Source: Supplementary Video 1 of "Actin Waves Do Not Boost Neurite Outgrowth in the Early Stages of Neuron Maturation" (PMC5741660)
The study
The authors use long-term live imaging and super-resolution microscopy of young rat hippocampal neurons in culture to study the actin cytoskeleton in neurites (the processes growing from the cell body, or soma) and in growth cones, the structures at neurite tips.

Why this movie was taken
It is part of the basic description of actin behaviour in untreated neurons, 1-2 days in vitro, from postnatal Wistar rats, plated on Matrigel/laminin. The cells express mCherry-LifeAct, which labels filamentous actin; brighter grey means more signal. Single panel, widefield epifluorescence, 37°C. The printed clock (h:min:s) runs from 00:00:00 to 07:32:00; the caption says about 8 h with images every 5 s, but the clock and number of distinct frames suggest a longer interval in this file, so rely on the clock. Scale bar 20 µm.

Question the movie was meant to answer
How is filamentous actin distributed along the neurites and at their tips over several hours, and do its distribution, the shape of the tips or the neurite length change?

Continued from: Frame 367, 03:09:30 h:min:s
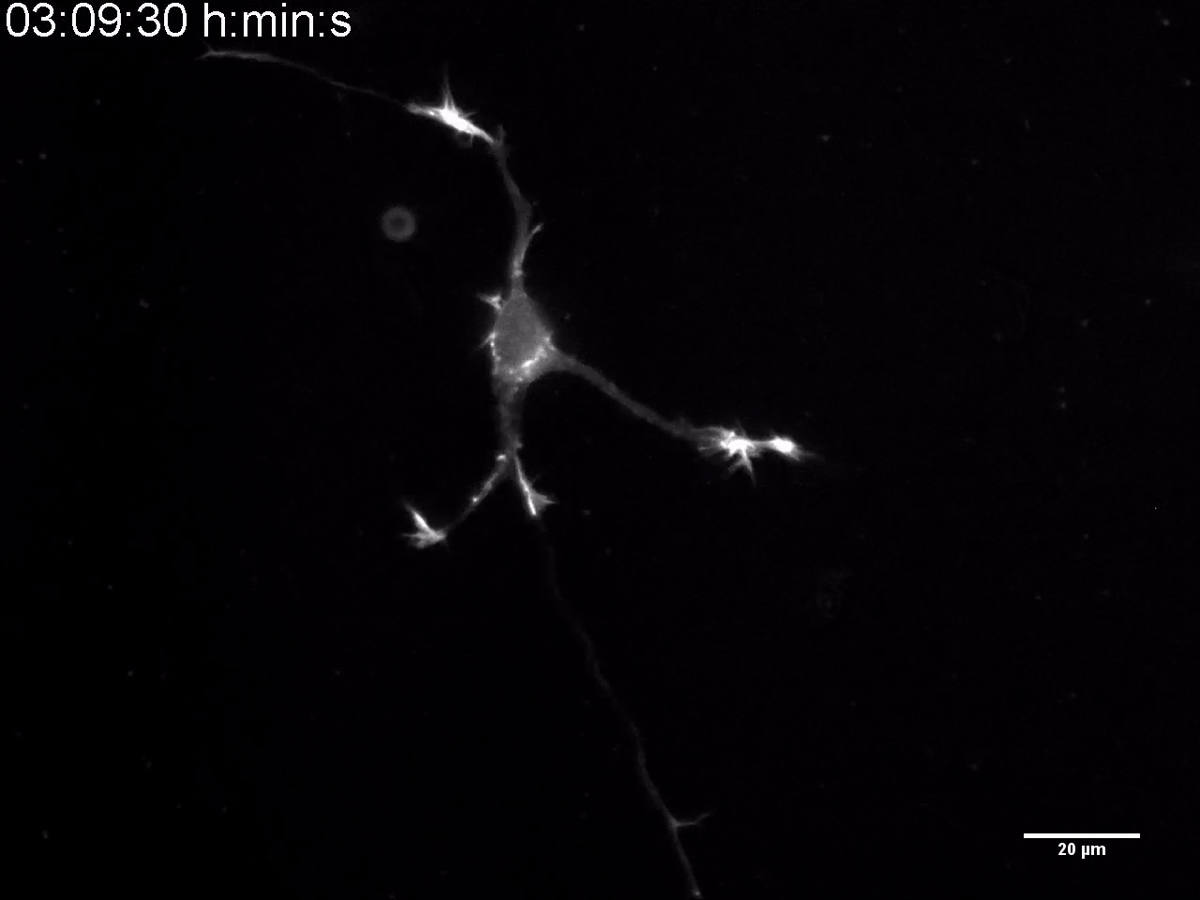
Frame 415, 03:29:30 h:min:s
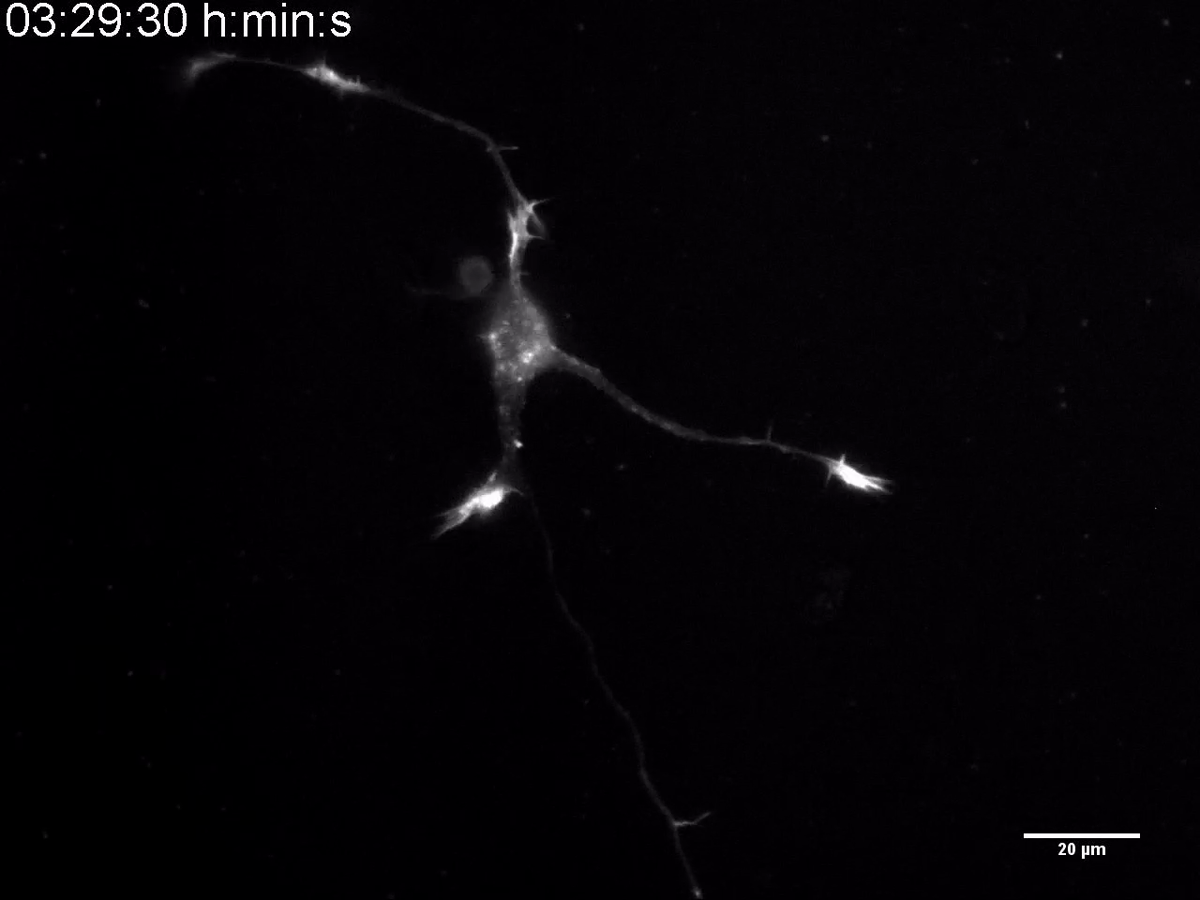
The neuron completes the pending wave cycles in its two long neurites, and its next fork wave enters the short branch. By 03:12 the thick neurite's patch and cone have fused, and the cone then advances about 12 µm at roughly 0.7 µm/min, recovering most of its pullback.

The upper neurite's wave reaches the tip around 03:20–03:23. The tip draws back only slightly, then opens into a broad cone a few micrometres beyond its starting point, so waves here can feed growth. The basal filopodia did precede another wave, now well along the shaft at nearly 3 µm/min. A third forms from filopodia on the soma's edge, gathers by 03:23 and enters the neurite, so waves can start on the cell body. It leaves behind a thin process reaching sideways from the soma.

The putative axon's patch travels about 20 µm while fading, then vanishes by about 03:19, some 25–30 µm beyond the fork, probably by disassembly. In contrast, the short branch's cone shrinks back to meet its incoming wave, shortening the branch by about 10 µm. This suggests the pullback is a shared response to an arriving wave.

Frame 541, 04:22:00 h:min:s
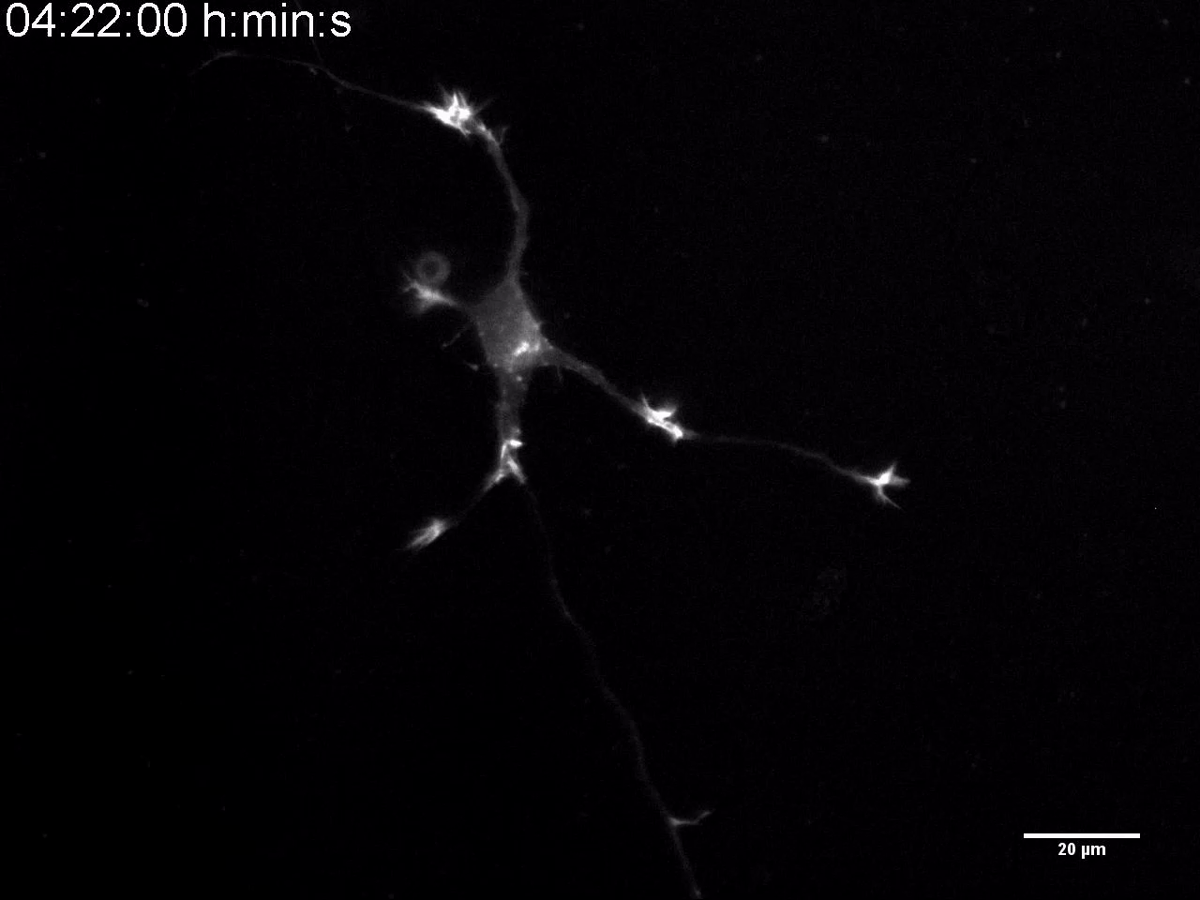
The neuron starts a fourth neurite directly from its soma and probably turns an actin wave into a branch. Spiky LifeAct signal gathers on the soma's edge by 04:13, then carries a growth cone roughly 10 µm out by 04:22. A faint thread lay there earlier, so the wave may be reinforcing an existing process.

In the upper neurite, a patch in the outer shaft splays filopodia sideways at about 04:02, turns off the shaft as a cone and leaves the field by about 04:10, trailing a thin branch. The original tip meanwhile loses its fan and thins to a thread, perhaps because supply is diverted, though defocus may contribute. Behind it, another wave stalls at the bend from about 03:57, and a later one joins it there at about 04:20.

The short branch completes its cycle: its cone regrows about 10 µm, mostly by 03:47, then dims and starts to draw back from about 04:13 as another wave creeps to the fork. The thick neurite pulls back about 10 µm as weak patches approach by 03:55, then slightly exceeds its starting length. A stronger wave now follows, nearly 40 µm behind the tip, which has not clearly retracted.

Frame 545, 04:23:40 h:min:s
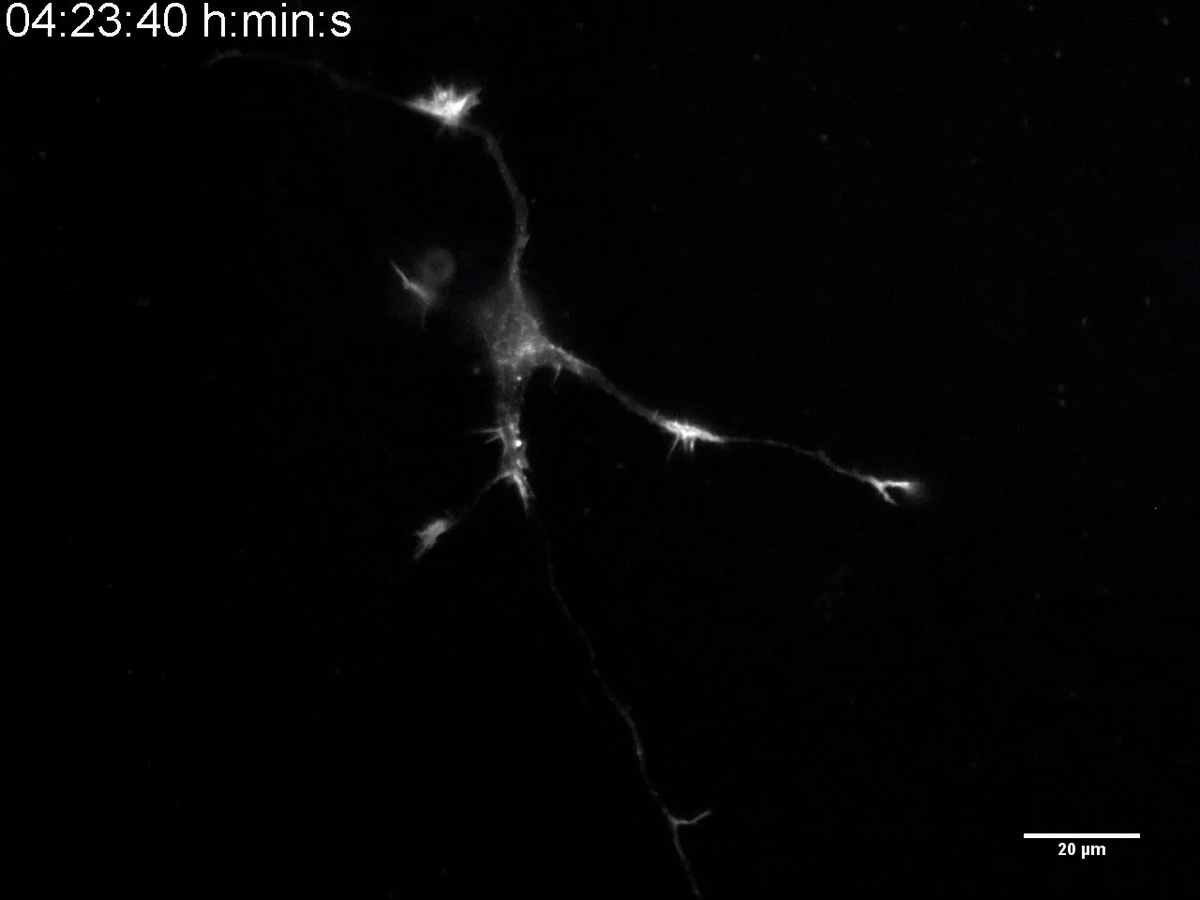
The neuron pushes its pending actin waves forward by rebuilding them, with no pullback yet. In the thick neurite, the LifeAct patch moves about 5 µm outward in 100 s, near 3 µm/min. It stretches along the shaft and swaps filopodia on one flank for new ones on the other, as expected if filaments assemble ahead and disassemble behind. The growth cone, still about 35 µm ahead, narrows to a spike and then forks, extending 1–2 µm. In several earlier cycles the cone was already yielding with the wave 30–35 µm away, so this one is holding slightly longer; distance alone does not set the start of pullback.

At the fork, filaments reaching both roots now favour the putative axon, extending about 5 µm into it, while the short branch's cone reshapes without growing. In the upper neurite, the actin at the bend loses its trailing part and opens into a fan, possibly before resuming outward travel.

The fourth neurite's cone shrinks to a thin filament bundle and its link to the soma fades, but a focus shift also blurs the soma, so collapse is unproven.

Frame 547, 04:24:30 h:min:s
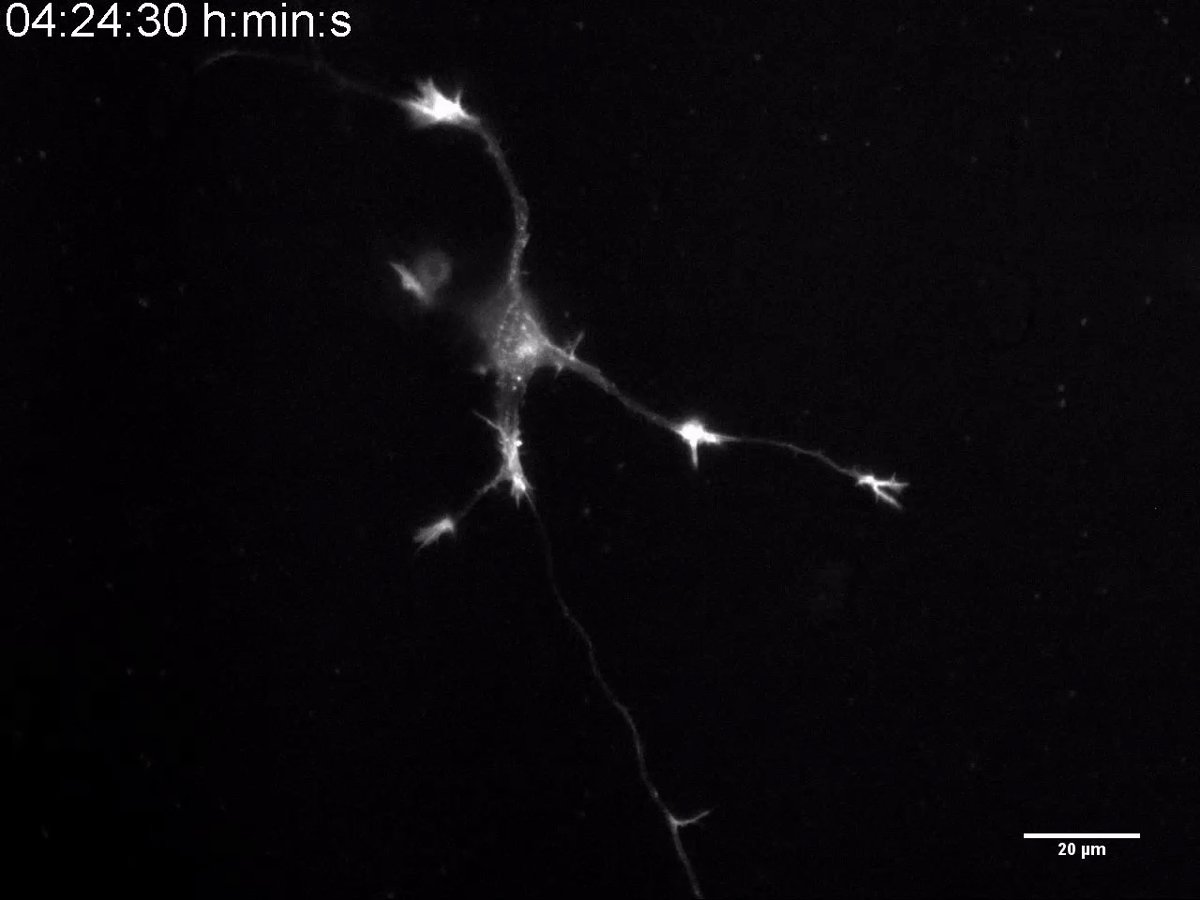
The neuron compacts the thick neurite's actin wave, and the growth cone ahead may be starting its pullback. The LifeAct patch's rear draws in about 4 µm while its front barely moves, leaving a dense core with one stout filopodium where there were several thin ones. Probably filaments disassemble or contract at the rear faster than the front advances; sharper focus may exaggerate the brightening.

About 30 µm ahead, the cone's tip sits roughly 2 µm nearer the soma, and its bright core has shifted back 3–4 µm as it splays stiff filopodia. That could be ordinary reshaping, but if it continues, retraction will have begun at about the same wave-to-cone distance as in several earlier cycles.

At the fork, filaments condense into both roots without entering the putative axon further. The fan at the upper bend shifts 1–2 µm outward. A forked filopodium appears at the thick neurite's base.

The soma is now sharper, yet the fourth neurite's link stays invisible, so real loss of its F-actin is more likely.

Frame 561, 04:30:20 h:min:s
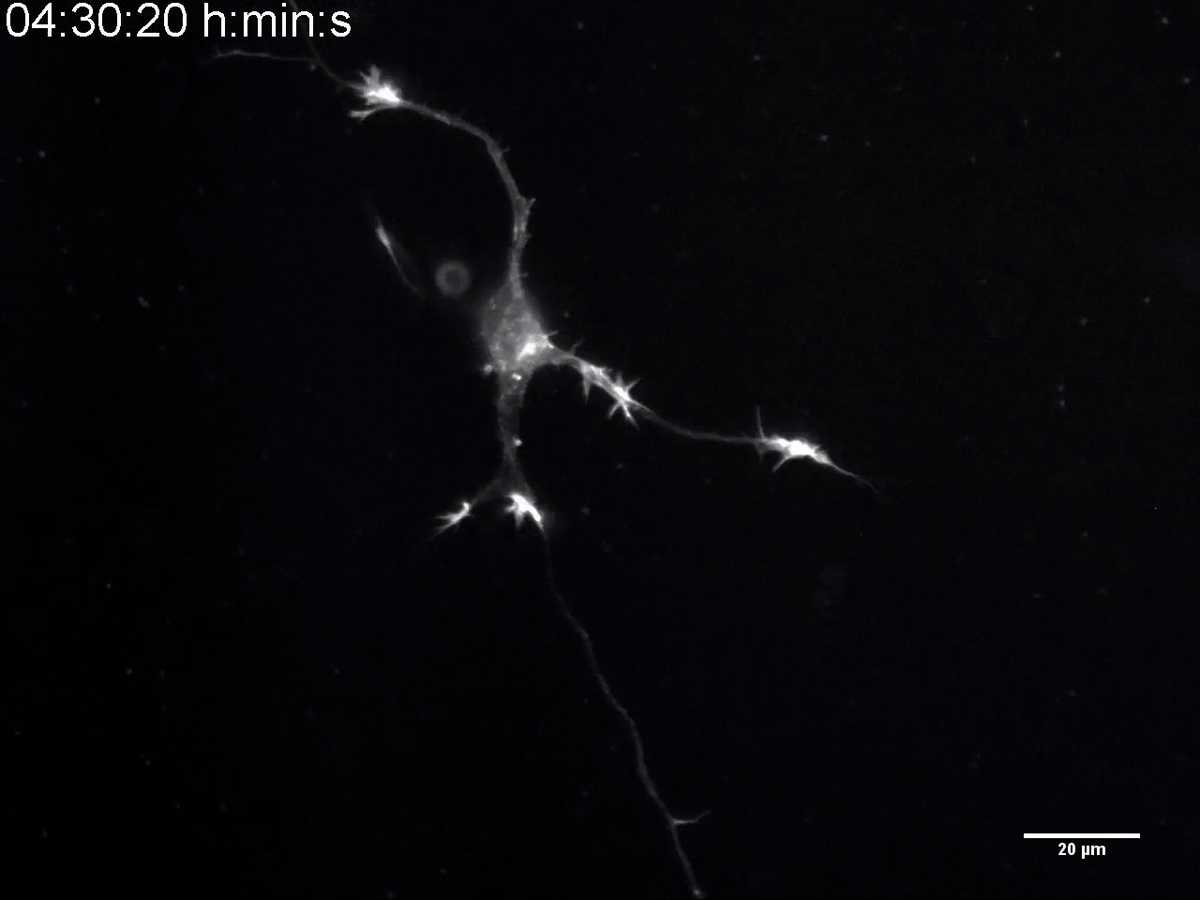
The neuron fuses the thick neurite's actin wave with its growth cone and builds another wave behind it. The LifeAct patch keeps moving at about 3 µm/min, while the tip holds until about 04:27; the earlier backward shift was therefore probably reshaping, not the start of pullback. With the gap near 25 µm, the cone then retracts and its filaments align with the patch's, leaving one spiky cone with a thin thread ahead, probably a retraction remnant. At the base, filaments spread from the forked filopodium along the shaft and gather into a new patch.

The fork wave clears the stem and splits: by about 04:28 an arm of filaments runs most of the way along the short branch, then the bulk concentrates in the putative axon's root. The short branch's cone draws back about 5 µm toward this arm, so even a partial wave may be enough to accompany pullback. The upper fan travels about 10 µm outward without a clear tip response.

The fourth neurite's narrow cone advances roughly 9 µm with a trailing filament, which argues against the suspected collapse.

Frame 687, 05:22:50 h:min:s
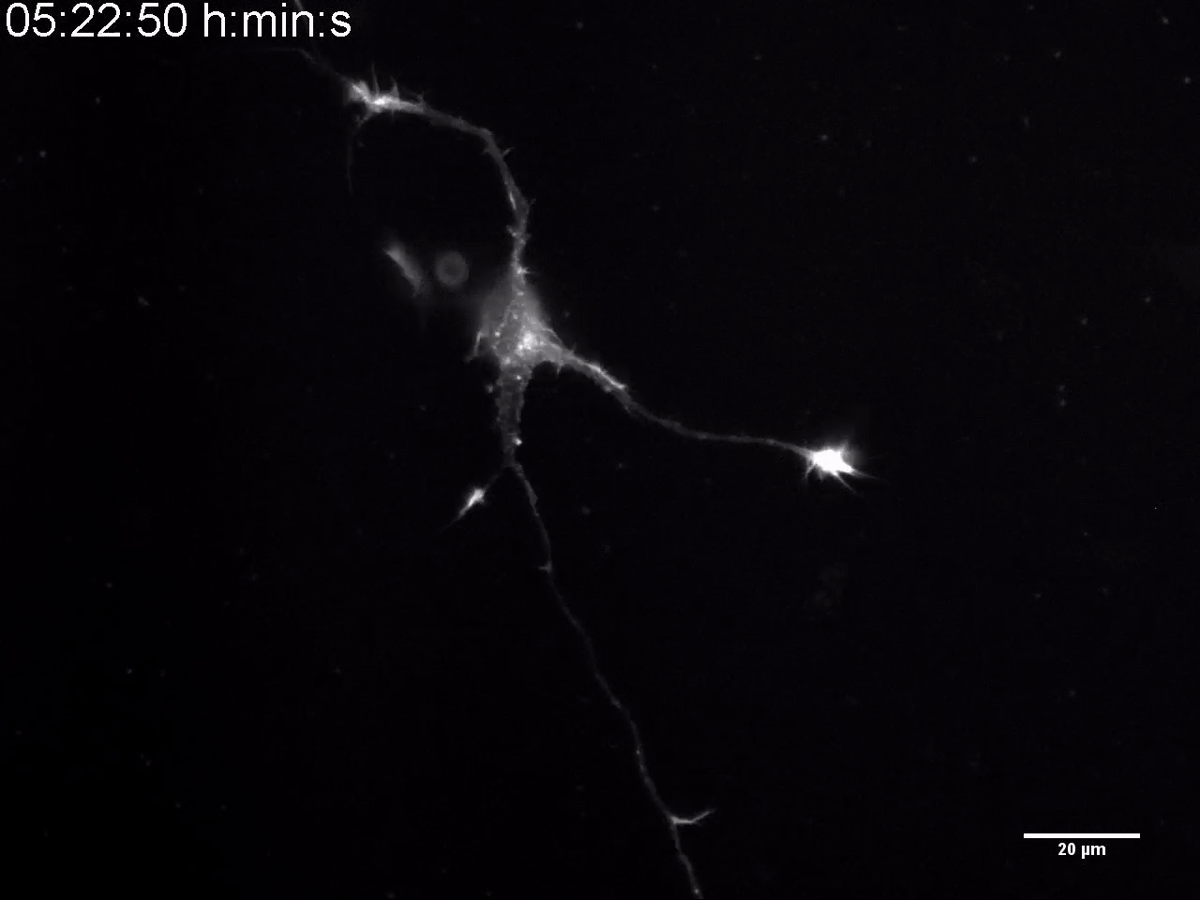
The neuron runs its thick neurite through two more wave cycles without lasting growth. The growth cone regrows, pulls back about 10 µm and is one saturated mass by 04:46; it repeats this by 05:11. Each time it regains about 10 µm at roughly 1 µm/min and stops near the same length, so filament delivery probably does not limit extension. Another wave may be forming near the soma.

The putative axon's LifeAct patch travels about 14 µm by 04:40, stalls and fades, again suggesting disassembly. A weaker wave leaves the fork at about 04:52, reaches the stalled remnant near 05:03, and both are gone within minutes. The short branch has drawn back to the fork by about 04:33, then recovers about 5 µm after 05:05.

Successive waves travel the upper neurite at roughly 1.5–2.5 µm/min, and two follow the newer branch to the field edge, at about 05:03 and 05:17. An earlier one turns off the outer shaft by 04:38 instead; from about 04:50 to 05:04 a narrow patch moves from there along a thin process that curves back toward the soma, probably the same wave in another branch. Separately, a patch gathers on the soma's edge from 05:09 and moves about 11 µm out by 05:22, possibly the fourth neurite restarting.

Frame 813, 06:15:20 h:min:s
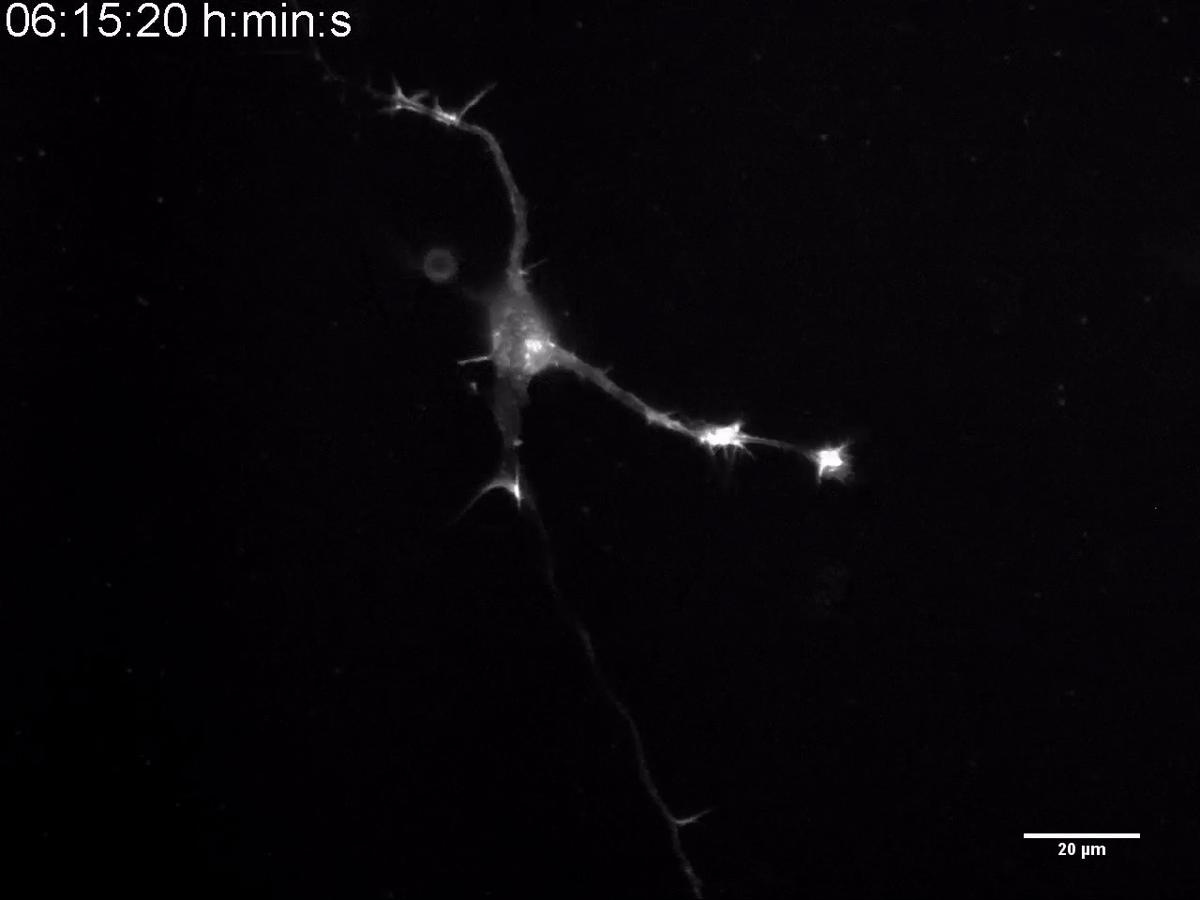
The neuron completes one wave cycle in its thick neurite and then sends two waves in close succession. The first travels at about 2 µm/min; the growth cone advances about 6 µm by 05:31, then pulls back about 14 µm, and the two fuse at about 05:45 while a new patch gathers near the base. This LifeAct patch lingers, stretches and splits. Its leading part reaches the cone at about 06:07 with a pullback of only 2–3 µm, while the lagging part becomes a second wave. That wave's core is now within 20 µm of a compact cone lying about where it was at 05:22, so there is still no net growth. The weaker the arriving patch, the smaller the pullback seems to be.

The upper neurite delivers waves to the field edge at about 05:28, 05:52 and 06:04, at irregular intervals, which confirms regular entry into the departing branch.

The patch beside the soma moves at nearly 2 µm/min up a thin process that curves to the upper shaft, nearly reaching it by 05:34. The two processes described separately earlier are therefore probably one link, which later fades.

At the fork, the short branch's cone is replaced by F-actin that persists from about 05:36, leaving a thin filament outward: pullback without regrowth so far. Filaments reach 10 µm or more into the putative axon at about 05:52, then withdraw.

